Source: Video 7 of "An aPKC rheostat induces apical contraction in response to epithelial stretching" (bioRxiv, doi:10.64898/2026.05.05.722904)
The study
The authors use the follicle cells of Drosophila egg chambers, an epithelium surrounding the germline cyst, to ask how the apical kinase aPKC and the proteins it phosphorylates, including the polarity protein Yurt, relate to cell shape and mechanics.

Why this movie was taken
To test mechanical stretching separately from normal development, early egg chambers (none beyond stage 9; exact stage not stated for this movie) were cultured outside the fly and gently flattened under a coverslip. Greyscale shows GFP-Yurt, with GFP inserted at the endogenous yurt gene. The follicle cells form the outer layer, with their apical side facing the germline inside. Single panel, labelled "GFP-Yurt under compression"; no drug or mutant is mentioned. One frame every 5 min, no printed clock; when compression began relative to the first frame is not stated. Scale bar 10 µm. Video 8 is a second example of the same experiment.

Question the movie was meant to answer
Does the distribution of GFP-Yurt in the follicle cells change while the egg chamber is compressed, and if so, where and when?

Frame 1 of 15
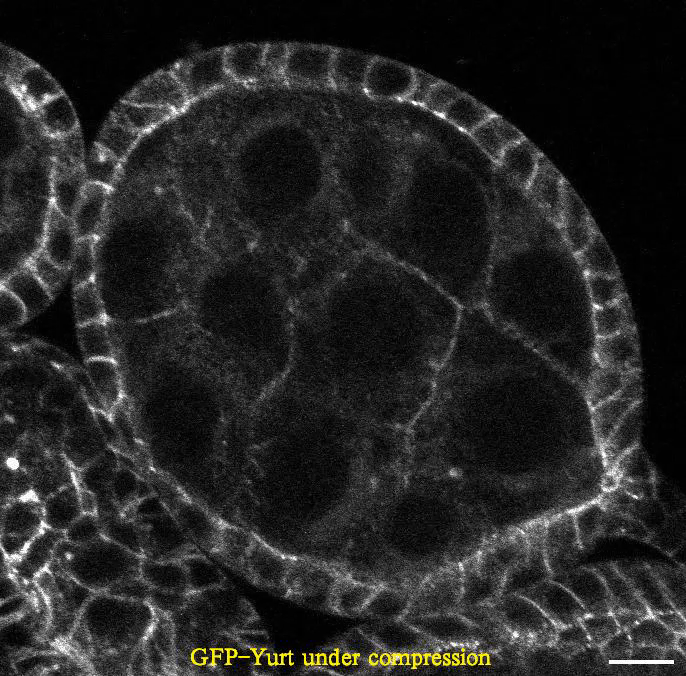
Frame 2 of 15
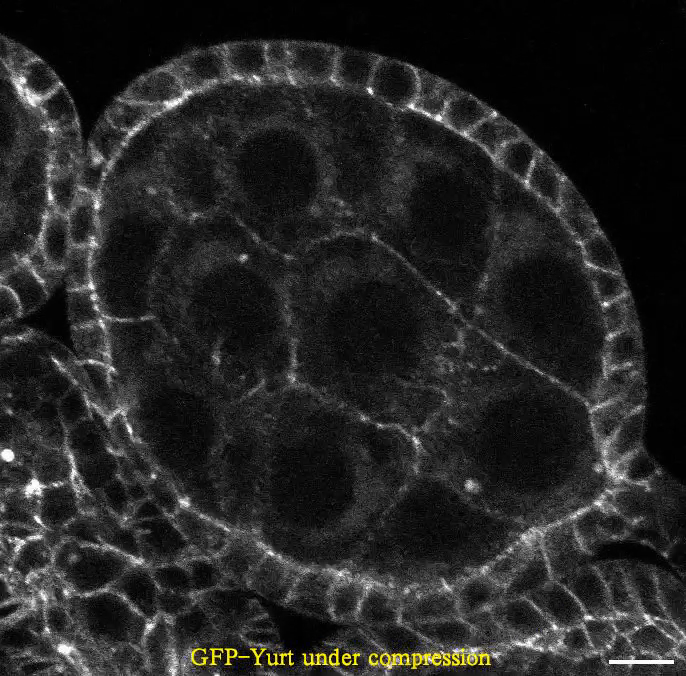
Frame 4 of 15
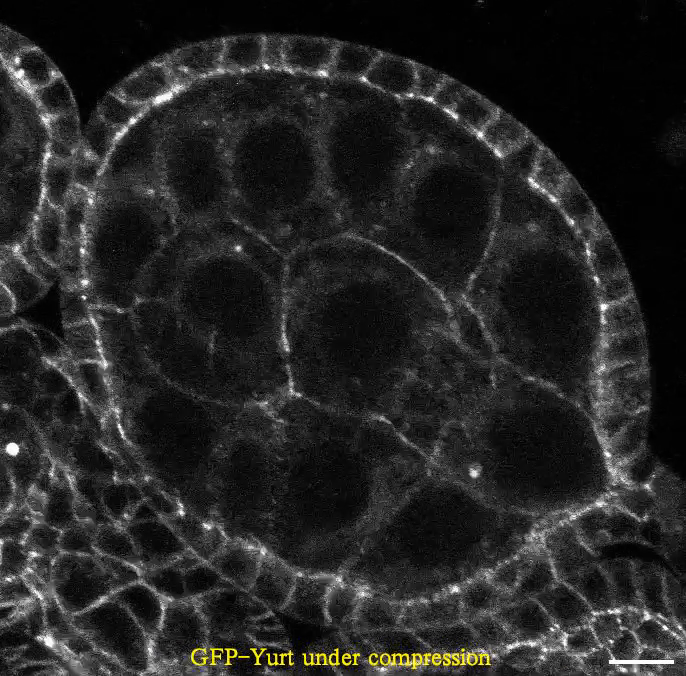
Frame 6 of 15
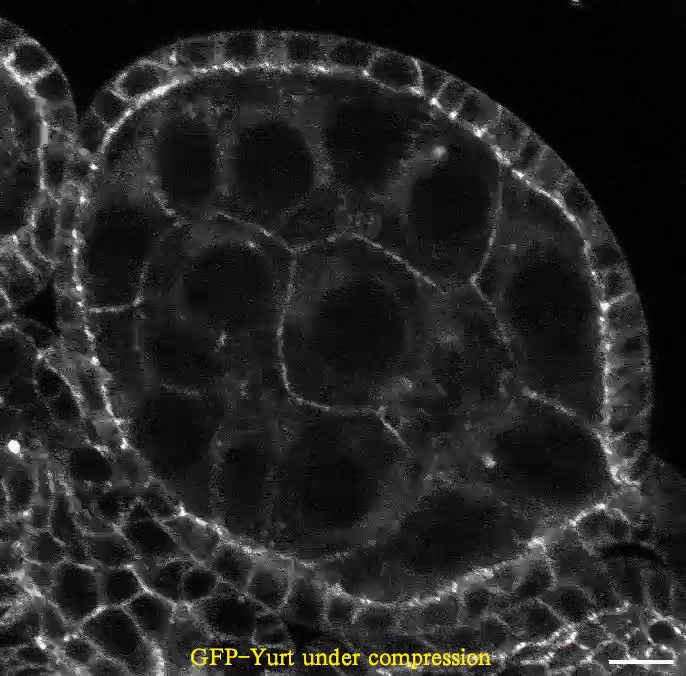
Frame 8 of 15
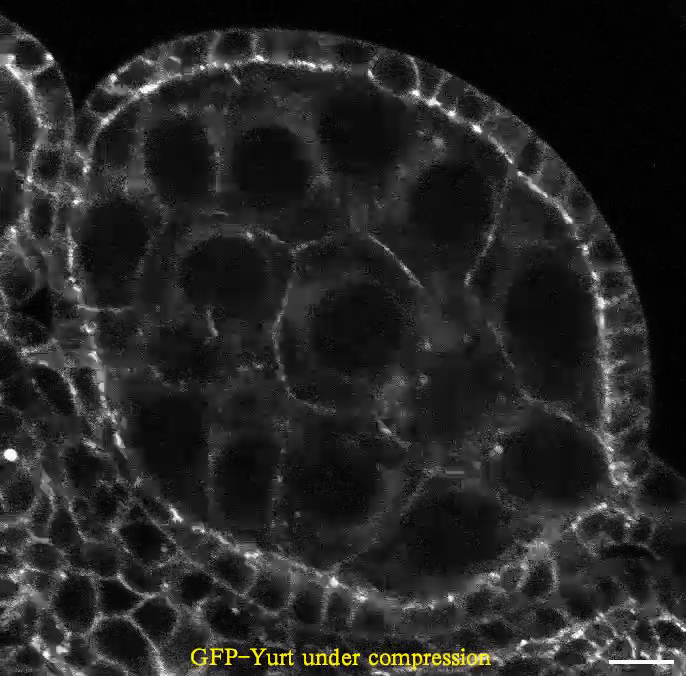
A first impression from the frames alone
Yurt is captured at apical junctions first, then fills the free apical membrane after the cyst has nearly stopped expanding. Seen: bright spots at the apical ends of lateral contacts strengthen over frames 1-5. The membrane between them lags and joins into a line most clearly over frames 8-10, when the cyst outline has almost stopped growing. Inference: there may be two binding steps, or one junctional seed from which Yurt spreads, with the second step delayed relative to strain rather than proportional to it. Established: aPKC phosphorylation normally excludes Yurt apically and Crumbs can bind it. Not excluded: improving focus early on, signal from the abutting germline membrane, and an ordinary drift in culture, since no uncompressed control is shown.

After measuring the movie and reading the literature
Yurt marks cell corners first, fills apex later
In one flattened fly egg chamber, the protein Yurt brightens first as spots at the inner ends of cell-cell contacts while the chamber widens, and fills the membrane between them mostly after widening has slowed; the paper already reports this order, and the delay behind widening did not recur in either of its two other compression movies.

Follicle cells normally keep Yurt off their germline-facing surface because aPKC phosphorylates it. The first reader saw Yurt collect at the apical ends of cell contacts, then fill the surface between them once the compressed chamber had nearly stopped widening. The tests that would settle the cause (an uncompressed chamber, junction and membrane markers, release of compression) are not in the data, and the lag did not recur in either other compression movie.

What is seen is confined to the outer arc of one chamber. Gaps brighten later than spots in 5 of 5 sectors, or 6 of 7 when cut finer, and later than the cyst widens in every sector. Spots gain about 70% of their eventual rise by frames 4-5, gaps about 6%. The cyst has finished nearly all of its 15% area gain by frame 9, and the apical arc shortens from frame 7 while filling continues. Filling starts near frame 6 and runs to frame 15.

Several measurements pull the other way. When apical signal is divided by lateral signal, spots also rise late and the separation shrinks to 1.5 frames. A cruder half-rise time gives mixed sector results. The apical line sharpens over frames 1-4, so early spot brightening is partly a focus or tilt effect. Left and bottom arcs mainly lose lateral Yurt. Cell height and contact spacing do not show clear stretching. The late gap rise is firmer: it occurs at stable line width, survives blurring, and nurse-cell membranes do not brighten.

S9 fills in step with its lengthening arc. S8 expands while its gap signal falls in every arc traced. Low-dose aPKC inhibition in S6 weakly shows the same order.

The order is the authors' published claim, in text, Fig 6F and this video's legend; Fig 7 attributes it to dilution of aPKC by stretch. I did not find the lag there. Slow kinetics after a mechanical step is the simplest account, but untested, and drift in culture is not excluded. The distance profiles permit spreading from junctions but are not monotonic in frames 6-8.

One point deserves a query. Fig 6E appears to show this chamber, and its '30 min' panel resembles frame 15, nominally 70 min, not frame 7 (by eye; the automated fit failed). Until resolved, give delays in frames.

A decisive test would image Yurt with both markers every 30-60 s through compression and release, beside uncompressed chambers.

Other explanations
1. Early focus or tilt change causes much of the early spot brightening (30%). FOR: changed nurse-cell view, apical line sharpens 11 to 8.5 px; early order weakens after division by lateral signal. AGAINST: gaps stay flat meanwhile, and the later rise occurs at stable width.
2. Culture drift or damage unrelated to stretch (25%). FOR: no uncompressed control; gaps rise after expansion; left and bottom arcs barely respond; S8 expands without filling. AGAINST: the paper's apical Yurt in naturally stretched stage 11-12 cells and after aPKC inhibition.
3. Junctional seed with outward spread (15%). FOR: in frames 3-5 the fraction of final rise falls with distance, 0.50, 0.35, 0.33, 0.26, 0.15 at 4-14 px, and is nearly flat by frames 9-11. AGAINST: in frames 6-8 it is not monotonic (0.75 falling to 0.35, then 0.56-0.62 at 14-18 px); about 14 untracked cells, 5-min frames, blur; two binding thresholds fit too.
4. Germline membrane signal (5%): nurse membranes do not brighten.
5. Codec or display artefact (5%): gaps survive blur matching and ratios.
Causes can combine, so figures need not sum to 100.

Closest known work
Nearest: the source preprint (10.64898/2026.05.05.722904, opened, passages): same order in this movie. What is left as new is only the lag behind expansion, in one chamber.
PMC8282337 (opened, passages): aPKC inhibition or knockdown gives Crumbs-dependent apical Yurt in follicle cells and Yurt drives apical constriction; no stretching or junction-then-apex time course in the passages read.
PMC5868995 (opened, passages): stretching follicle cells dilutes apical Crumbs, Kibra, Expanded and Merlin; same dilution idea, different readout (Yki), developmental stretching, no Yurt in the passages read.
PMC5711895 (abstract only): Crumbs, Moesin and Yurt regulate junctions in pupal wing; no compression mentioned.
PMC2885938 (abstract only): aPKC phosphorylation excludes Baz from the apex; analogous logic for another protein.

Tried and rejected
The outer-edge tracer failed in S8 and S6 and was replaced by an apical-only tracer. The S8 bottom trace first locked onto the caption and was redone with it masked. Main 'bottom' frame 1 was mistraced (radius 331) and ignored. Junction versus mid-gap sampling at lateral-contact peaks was too noisy to order the phases: gap/junction ratio 0.66 at frame 1, 0.82 at 5, 0.56 at 7, 0.96 at 15. First-crossing half-rise per sector was mixed, so I repeated it with a monotone-fit mean rise time; both are reported. Automated matching of Fig 6E gave inconsistent scales; the match is by eye. S9 lateral signal at frame 5 is missing. Cell thickness hardly changed (34-37.5 px) and contact spacing did not increase (about 28-35 px), so direct cell stretch was not demonstrated; strain is judged only from cyst area and arc length in one plane, which also shifts early.

